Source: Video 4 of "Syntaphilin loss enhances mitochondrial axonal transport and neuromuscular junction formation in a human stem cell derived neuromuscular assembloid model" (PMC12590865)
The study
The authors fuse spinal cord organoids, made from human embryonic stem cells (line RC17), with spheroids of human primary skeletal muscle cells to make 3D neuromuscular assembloids. They use these to study how human nerve-muscle junctions form, and whether the axonal mitochondrial anchor protein syntaphilin affects this.

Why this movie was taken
It is part of the basic description of the model, made with wild-type (unedited) assembloids, and is one of three calcium recordings (Videos 2 to 4). The caption mentions no drug or stimulation. Green is the calcium signal in muscle fibres. The indicator is not named in the caption or methods; the acknowledgements cite a plasmid carrying GCaMP6 with the name MHCK7, so it is probably GCaMP6 expressed in muscle (brighter when calcium rises). Single panel, one colour, 352 frames, 174 by 154 pixels. Assembloid age, frame interval, scale and microscope settings for this movie are not given, and no clock or scale bar is visible in the frames shown.

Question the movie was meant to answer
Does calcium in the muscle fibres of an assembloid change over time without stimulation, and if so, where and in what pattern?

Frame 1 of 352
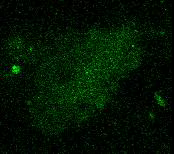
This assembloid joins human spinal cord tissue, containing motor neurons, to primary skeletal muscle cells that fuse into multinucleated fibres. At a working nerve-muscle junction, a motor axon releases acetylcholine, receptors depolarise the fibre, and the voltage sensor Cav1.1 opens RyR1 channels so that the sarcoplasmic reticulum floods the cytosol with calcium and the fibre contracts; SERCA pumps then return it to store. Probably only the muscle carries the sensor, likely GCaMP6, so neurons would be seen only through their effect on fibres. The recording asks whether muscle calcium rises without stimulation. Even if it does, immature fibres can also fire on their own, so activity alone would not prove nerve drive.

At this moment most of the muscle appears to be at low calcium: a broad, oblique mass of tissue gives a dim, fairly even signal, with no fibre standing out along its length. Some of that haze may be out-of-focus fibres or autofluorescence. A compact rounded profile and a short elongated one, on opposite sides of the mass, are much brighter. They could be cells with raised calcium, cells expressing more sensor, or dying cells that have lost calcium control; one frame cannot separate these, but whether their signal changes will help.

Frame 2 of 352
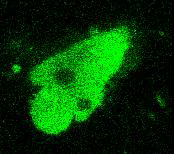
The muscle fires without stimulation: cytosolic calcium rises across nearly the whole mass within one frame. Brightening is simultaneous from end to end at this sampling, so no starting point or wave can be seen. An action potential triggering release from the sarcoplasmic reticulum would explain this better than slow diffusion from one site, though the frame interval is unknown. The two bright profiles outside do not join in and stay close to their earlier level, arguing against a global illumination change and for a response confined to this muscle.

The smooth, lobed outline now suggests one large, swollen myotube, or a few tightly packed or coupled ones, rather than the diffuse tissue I first described. Two rounded areas stay dark; they are probably nuclei, since GCaMP6 is usually kept out of the nucleus, or else vacuoles. A dim fringe along one flank brightens only faintly, as light spreading from the main body could make it do; it is perhaps a separate, quiet fibre. Whether a motor axon or the muscle itself started this cannot be told.

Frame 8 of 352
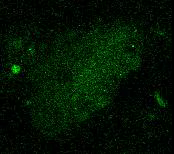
The muscle fires as a short burst, then returns to low calcium. Its cytosolic signal falls after the first peak, rises twice more to similar brightness and drops well below the troughs by the end. Probably each peak is renewed release from the sarcoplasmic reticulum, with SERCA lowering calcium in between. The intermediate troughs look only partly cleared. With peaks on alternate frames, sampling may be too coarse to show the true rate or every spike.

The muscle keeps its compact, lobed form through peaks and troughs, and the dark areas stay where they were, so no shortening can be seen. At the final low the outline looks broader and the notch between lobes fades, but only because the muscle is then hardly brighter than the dim tissue around it. The outside profiles never pulse with the muscle, and the background stays level, so the burst is not a change of illumination. Motor input or intrinsic rhythmic firing could each produce this burst.

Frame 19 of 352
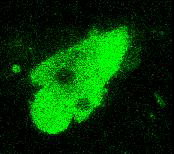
The muscle keeps firing in repeated transients, and in several of them the rounded lobe is bright while the tapered end is not. After one muscle-wide peak and a return to low calcium, this happens three times on alternate frames: the lobe is high while the tapered end lags, and in the next frame the tapered end is high while the lobe has already begun to fall. In the last of the three, only the lobe and the cytoplasm beside the lower dark area have risen. Calcium then falls everywhere before almost the whole muscle fires again and stays high for two frames, as bright as any earlier peak.

My earlier reading of end-to-end simultaneity therefore does not hold for every view. A calcium wave starting in the lobe is possible. However, the sharpest boundary runs nearly level across the rounded lobe and the separate small lobe beyond the notch, ignoring the oblique axis of the muscle. A cell-wide transient that starts midway through a line-by-line scan explains that better.

The lobes and dark areas stay in place at low and high calcium, so shortening is not evident. Motor drive remains undetermined.

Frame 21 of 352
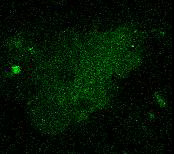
The muscle clears this large transient within two frames, dropping to a little over half of its rise and then nearly to the resting haze, with no new peak interrupting the fall. Release from the sarcoplasmic reticulum has probably stopped while SERCA pumps calcium back. GCaMP6 itself lets go of calcium slowly, so cytosolic calcium may fall faster than the signal does.

The decline is uneven. The rounded lobe starts about as bright as the tapered end but is clearly dimmer one frame later, holding about half of its peak signal, while the tapered end, the flank and the small lobe beside the lower dark area keep about three quarters. The small lobe lies at the same level as part of the rounded lobe, so a lag between scanned lines cannot be the whole cause. Faster clearance in the rounded lobe is possible; sensor level or tissue thickness could contribute.

At low calcium, the quiet fringe is almost as bright as the muscle, making the outline look broader. That reflects lost contrast with neighbouring tissue rather than relaxation.

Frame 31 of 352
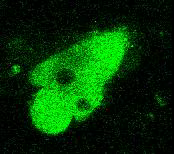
The muscle fires about five times in ten frames, mostly on alternate frames, and falls close to the resting haze between most of them. Because a transient can clear almost completely in one frame here, each return to high signal implies renewed sarcoplasmic reticulum release, probably a new action potential. In the second event the signal stays raised for two frames, so release was either longer or repeated. The lows between events lie slightly above rest, as expected if the next release begins before SERCA has finished.

The rounded lobe leads only in the first frame of that longer event; in the next frame the tapered end is brighter. That is the order seen earlier, when a rise was caught partway. In the other peaks the tapered end is as bright as the lobe or brighter. Fixed differences in sensor or thickness therefore cannot explain all the unevenness; scan timing or changing spread of calcium could. The cytoplasm beside the upper dark area stays dimmer each time, so local thickness or sensor level probably matters there.

The fringe still does not clearly join, and the dark areas hold their places, so shortening is not evident. What triggers the firing remains unknown.

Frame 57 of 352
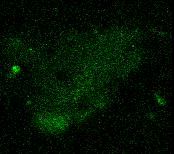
The muscle keeps firing without visible run-down. It makes about ten muscle-wide rises in this interval, roughly one every two or three frames, several of them held for two frames, and the strongest match the opening peaks. SERCA therefore refills the sarcoplasmic reticulum well enough between releases to support this pace. Calcium drops near rest only three times, at the beginning and the end of the interval; in the middle the troughs stay well above it, so releases there are probably too close together for complete clearance. More spikes may have occurred between frames.

In a few frames the rounded lobe is much brighter than the tapered end, and each time the whole muscle is bright in the next frame or stays raised. The present view is the clearest early stage: only the outer part of the lobe has begun to brighten, along a nearly level boundary, while the rest is at rest. A transient beginning late in a line-by-line scan fits this well. Release starting at that end remains possible.

The dark areas keep their spacing, so shortening is still not evident. The outside profiles do not pulse with the muscle, and nothing yet identifies the trigger.

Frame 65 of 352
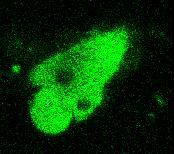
The muscle fires four times in eight frames. Calcium is high one frame after the last low, clears almost to rest, returns, falls again, then stays high over two frames, dips once more and rises to a peak as strong as the one before. Clearance can therefore be faster than the two frames I described for the large transient: one frame is enough. Release must be renewed each time, probably by separate action potentials. The first dip is nearly complete, but the next two stay progressively further above rest, so later releases probably begin before SERCA has finished pumping and GCaMP6 has let calcium go.

The lobe-only signal was followed at once by a muscle-wide rise, so it was more likely the onset of a new transient than slow local clearance. A late start within one scan or a wave leaving that lobe would both fit.

The outline and dark areas hardly shift at the peaks. Irregular spacing of the sampled peaks does not reveal whether nerve or muscle sets the rhythm.

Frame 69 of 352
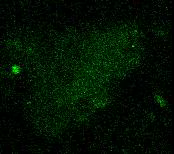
The muscle completes this burst: calcium falls sharply, one more muscle-wide release restores nearly the same peak, and the signal then clears to the resting haze over two frames. The first fall goes further in one frame than the last one does, so the peaks were probably sampled at different moments in their transients, or release lasted longer in the final one. SERCA uptake after the last action potential would explain the return to rest.

In both falls, the rounded lobe drops further than the tapered end, although the two were similarly bright at the peaks. The small lobe beside the lower dark area, scanned at about the same time if lines run across the tissue, stays slightly brighter than the rounded lobe. Scan timing alone therefore does not explain the unevenness; faster clearance in the rounded lobe is possible, as are differences in sensor level or thickness.

The dark areas hold their places, so strong shortening is still not evident, and the trigger remains unknown.

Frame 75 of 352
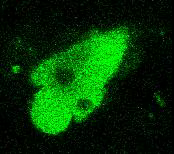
The muscle starts firing again in the very next frame, so the return to rest I called the end of a burst may have been only a pause within continuing activity. Calcium then alternates between muscle-wide peaks and deep troughs, before two peaks fall on consecutive frames. The rounded lobe and much of the central flank are brighter in the second of these, which points to renewed or continuing sarcoplasmic reticulum release rather than decay. The spacing has therefore shortened or shifted against the sampling; alternate-frame peaks may not show the true rhythm.

Each trough falls most of the way to rest within one frame but stays slightly above it, suggesting that SERCA uptake is quick and the next action potential probably comes before clearance is complete. The tapered end keeps more of its peak signal than the rounded lobe in both troughs, as in the earlier falls, so faster clearance on the lobe side remains a consistent possibility.

The dark areas hold their places, and nothing shows whether nerve or muscle sets the pace.

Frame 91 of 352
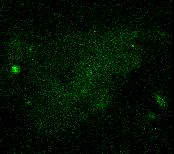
The muscle partly clears its calcium, then fires about five more muscle-wide transients before falling to its deepest low so far. The peaks come every two or three frames and keep nearly the strength of the earlier ones, so the sarcoplasmic reticulum is not visibly depleted. Early in this run the rounded lobe brightens alone, along a level boundary, and the whole muscle is bright over the next two frames, again the order expected when a rise is caught partway through a scan. At the final low SERCA has probably caught up after the last release, so GCaMP6 is nearly calcium-free and the muscle merges with the resting haze.

As calcium falls, the rounded lobe and the shoulder beside the upper dark area dim more than the tapered end and the flank. This now recurs in most falls, including between parts that lie at the same level, which makes faster clearance on that side more plausible, although thickness or sensor nonlinearity could mimic it.

The notch and the lower dark area look sharper at peaks, but the two dark areas do not come closer together, so better contrast explains this and shortening need not be invoked. The trigger remains unresolved.

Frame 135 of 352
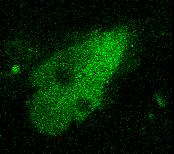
The muscle continues to fire at much the same pace, about 16 muscle-wide rises over this interval, or one every two to three frames. Calcium returns close to rest several times between them, so SERCA still clears individual releases fully, often within one frame. The strongest peaks are now about a tenth lower than in the opening. A bright profile outside the muscle, which does not pulse, has faded by a similar fraction, so loss of sensor fluorescence under the light can explain this and store depletion need not be invoked.

The rounded lobe leads in seven frames, each time as calcium is rising or has just risen, and the tapered end then catches up. At the other moments, including most peaks, the tapered end outshines the lobe. Lasting thickness or sensor differences therefore probably set the usual ranking, while the reversals mark transients caught partway through their rise.

The dark areas keep their spacing at high and lower calcium, so shortening is not evident even though the muscle is firing repeatedly. It may be held by surrounding tissue, or its contractile apparatus may be immature. The trigger remains unknown.

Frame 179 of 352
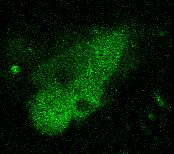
The muscle keeps firing, but its transients are becoming smaller, broader and less frequent. It makes about a dozen rises here against 16 in the previous interval of the same length, and many now span two or three frames instead of one. The strongest peak is about a fifth below the opening ones. The steady profile outside has also faded, by roughly a sixth, so fading sensor accounts for much of the loss of height, but not for the change in shape. Longer release, slower SERCA uptake or closer-spaced action potentials could broaden the transients. Some falls are still complete within one frame, so fast clearance has not been lost.

Which end carries more calcium still reverses. The rounded lobe leads in seven frames, mostly early in a rise, and twice in succession just now; otherwise the tapered end is brighter. A scan running from the tapered end toward the lobe would sample the lobe later in each rise and so give this order; a wave starting in the lobe would look similar.

The dark areas keep their spacing, so there is no evidence of shortening. The trigger remains unknown.

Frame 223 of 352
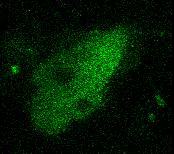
The muscle now holds its calcium up for long stretches instead of returning to rest after each transient. After several broad rises, the signal stays raised across the whole body for eight frames, then collapses almost to rest in a single frame; a second plateau of about six frames follows. The sarcoplasmic reticulum is probably releasing continuously or in fused, closely spaced transients, as in a tetanus, though spikes too fast for the sampling cannot be excluded. The abrupt collapse shows that SERCA can still clear the cytosol quickly once release stops.

The strongest signal is about a quarter lower than at the start. The steady outside profile has faded by about a fifth, so much of this loss could be fading sensor, but the change from brief spikes to plateaus cannot.

The tapered end outshines the rounded lobe throughout the plateaus, when calcium is steady, so thickness or sensor level probably sets that ranking. The lobe leads in only six frames, mostly at the start of a rise, as a later-scanned lobe or a wave leaving it would. The dark areas keep their spacing even during sustained high calcium, so no tonic shortening is seen. The trigger remains unknown.

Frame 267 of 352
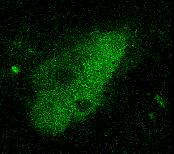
The muscle continues to release and clear calcium, but its strongest signal has fallen to less than two thirds of the opening peaks. The steady outside profile has lost only about a quarter, so fading sensor probably does not explain all of the decline; smaller release is a reasonable guess. Rises are also fewer, about seven in this interval. Calcium stays raised over long stretches in the middle, then drops to rest within one frame, as low as in the early pauses. The cytosol can therefore still be cleared fully, and the broad signals are not simply a pump that has failed.

The tapered end leads for most of the interval, especially during the plateaus. The rounded lobe leads in six separate frames, including the first one after the deep low, when calcium is just beginning to rise again. This is the same order as in earlier rises and again fits a late-scanned lobe or a wave leaving it.

The dark areas keep their spacing. The rounded lobe's outer edge has grown gradually softer, while the opposite flank and the outside profile stay sharp; that slow local change suggests the lobe has shifted slightly in depth or shape, not that it shortens with each release. The trigger remains unknown.

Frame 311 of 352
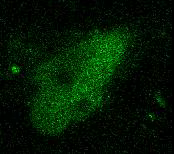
The muscle is still cycling, but between weaker highs and incomplete lows. Its calcium signal now swings over only about a third of the opening range and never reaches the lowest levels seen earlier. The changes are slower too: after a high near the middle of this interval the signal sags over several frames, and even the steepest one-frame fall is about a quarter of those in the opening. SERCA uptake is probably slower, or scattered small releases keep topping up the cytosol.

Smaller peaks with poorer clearance resemble muscle fatigue: in mouse fibres driven to fatigue, peak calcium falls while calcium between contractions rises (PMC11481000). Here the fading sensor complicates the comparison. It should lower highs and lows alike, however, and the lows have not fallen. Damage from long illumination is another possibility.

The rounded lobe leads in six scattered frames, most of them followed at once by a brighter tapered end, so a rise caught partway still fits. The dark areas keep their spacing; they blur mainly when the surrounding calcium, and therefore the contrast, is low. Shortening is not evident. The trigger remains unknown.

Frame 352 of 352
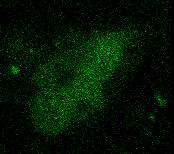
The muscle is still releasing and clearing calcium as the recording ends, but weakly. Small muscle-wide rises recur every few frames, about nine in this interval, and each subsides gradually over several frames before the next. The highest is under half of the opening peaks, and the swing between high and low is about a quarter of what it was. The steady outside profile has faded by only about a third, and the lows have not fallen with the highs, so fading sensor alone is an unlikely explanation. Reduced release together with slower or incomplete SERCA clearance would fit, as would injury from illumination.

The tapered end usually leads, and the rounded lobe leads briefly at the start of some rises, as before. The dark areas are clear when surrounding calcium is high and blur when it is low, but they have not moved closer together, so the movie gives no sign of shortening.

Muscle calcium therefore changes repeatedly without reported stimulation, across this whole body, while the outside profiles never pulse with it. Motor drive and intrinsic firing both remain possible in this cell; blocking acetylcholine receptors would help separate them.

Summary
In skeletal muscle, an action potential makes Cav1.1 open RyR1, calcium leaves the sarcoplasmic reticulum, and SERCA pumps it back; motor axons can trigger this through acetylcholine. The sensor, probably muscle GCaMP6, shows only the calcium. One large lobed body, probably a swollen myotube or a few coupled ones, starts near rest in frame 1 and fires throughout by frame 2. Until about frame 135 it fires a muscle-wide transient every two or three frames, rising and clearing within about one frame, with brief returns to rest (frames 8, 21, 69, 91). Activity then changes. Transients become broader and fewer, and calcium is held up in plateaus (for example frames 195–202) that can still collapse to rest in one frame (203, 258). Peaks shrink throughout, and by frames 312–352 they are under half of the opening height, with slow falls and incomplete lows. Fading sensor explains part of this, since a non-pulsing profile outside the muscle loses about a third of its brightness. Spike rate and real-time speed are unknown, because sampling can miss spikes and no frame interval is given.

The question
The movie answers most of it. Calcium in this muscle clearly changes over time with no reported stimulation: frames 1–2 show the rise, 19–21 the clearance, and 22–31 repeated firing. The response covers the whole lobed body, while the outside profiles never pulse with it. The pattern is nearly continuous irregular firing that slows, broadens and weakens. This body is probably not typical of every fibre: in another calcium recording from the same study (Video 3), a fibre gives sparse, isolated transients whose largest peaks stay about as strong to the end. The movie does not show whether one or several fibres fire, or whether motor neurons drive it. Companion recordings favour a motor contribution to contraction in these assembloids: muscle movement falls after curare in Video 5, and no movement is detectable in the muscle-only organoid of Video 6. In other human neuromuscular cultures curare abolished muscle calcium transients (PMC10730704), and primary human muscle cells without neurons typically do not contract on their own (PMC7909653).

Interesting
Peaks shrink while lows do not, and clearing slows. This resembles fatigue, in which peak calcium falls and calcium between contractions rises (PMC11481000). I am confident of the change in signal, less so of the cause; bleaching and light damage could contribute. Recording with much less light, with a constant reference fluorophore and rest periods, would separate them.

The rounded lobe often brightens before the tapered end (frames 11, 13, 15, 77, 101). The sharpest boundaries run level across separate lobes and ignore the muscle's axis, so scan lag is likelier than a calcium wave (moderate confidence). Falls differ: the lobe and the shoulder beside the upper dark area lose signal faster than the flank, even between parts at the same level. Local differences in clearance, thickness or sensor could cause this. Faster imaging with the scan rotated would help.

Despite strong calcium release, the two dark areas keep their spacing to within about 1%, so no shortening is visible. The muscle may be mechanically held or have immature myofibrils, or it may move out of the plane. A membrane marker imaged in 3D would test this.

The fringe beside the body brightens only faintly at peaks, and less with distance, as spread light would. It could be uninnervated, uncoupled or less mature muscle, or tissue with little sensor.

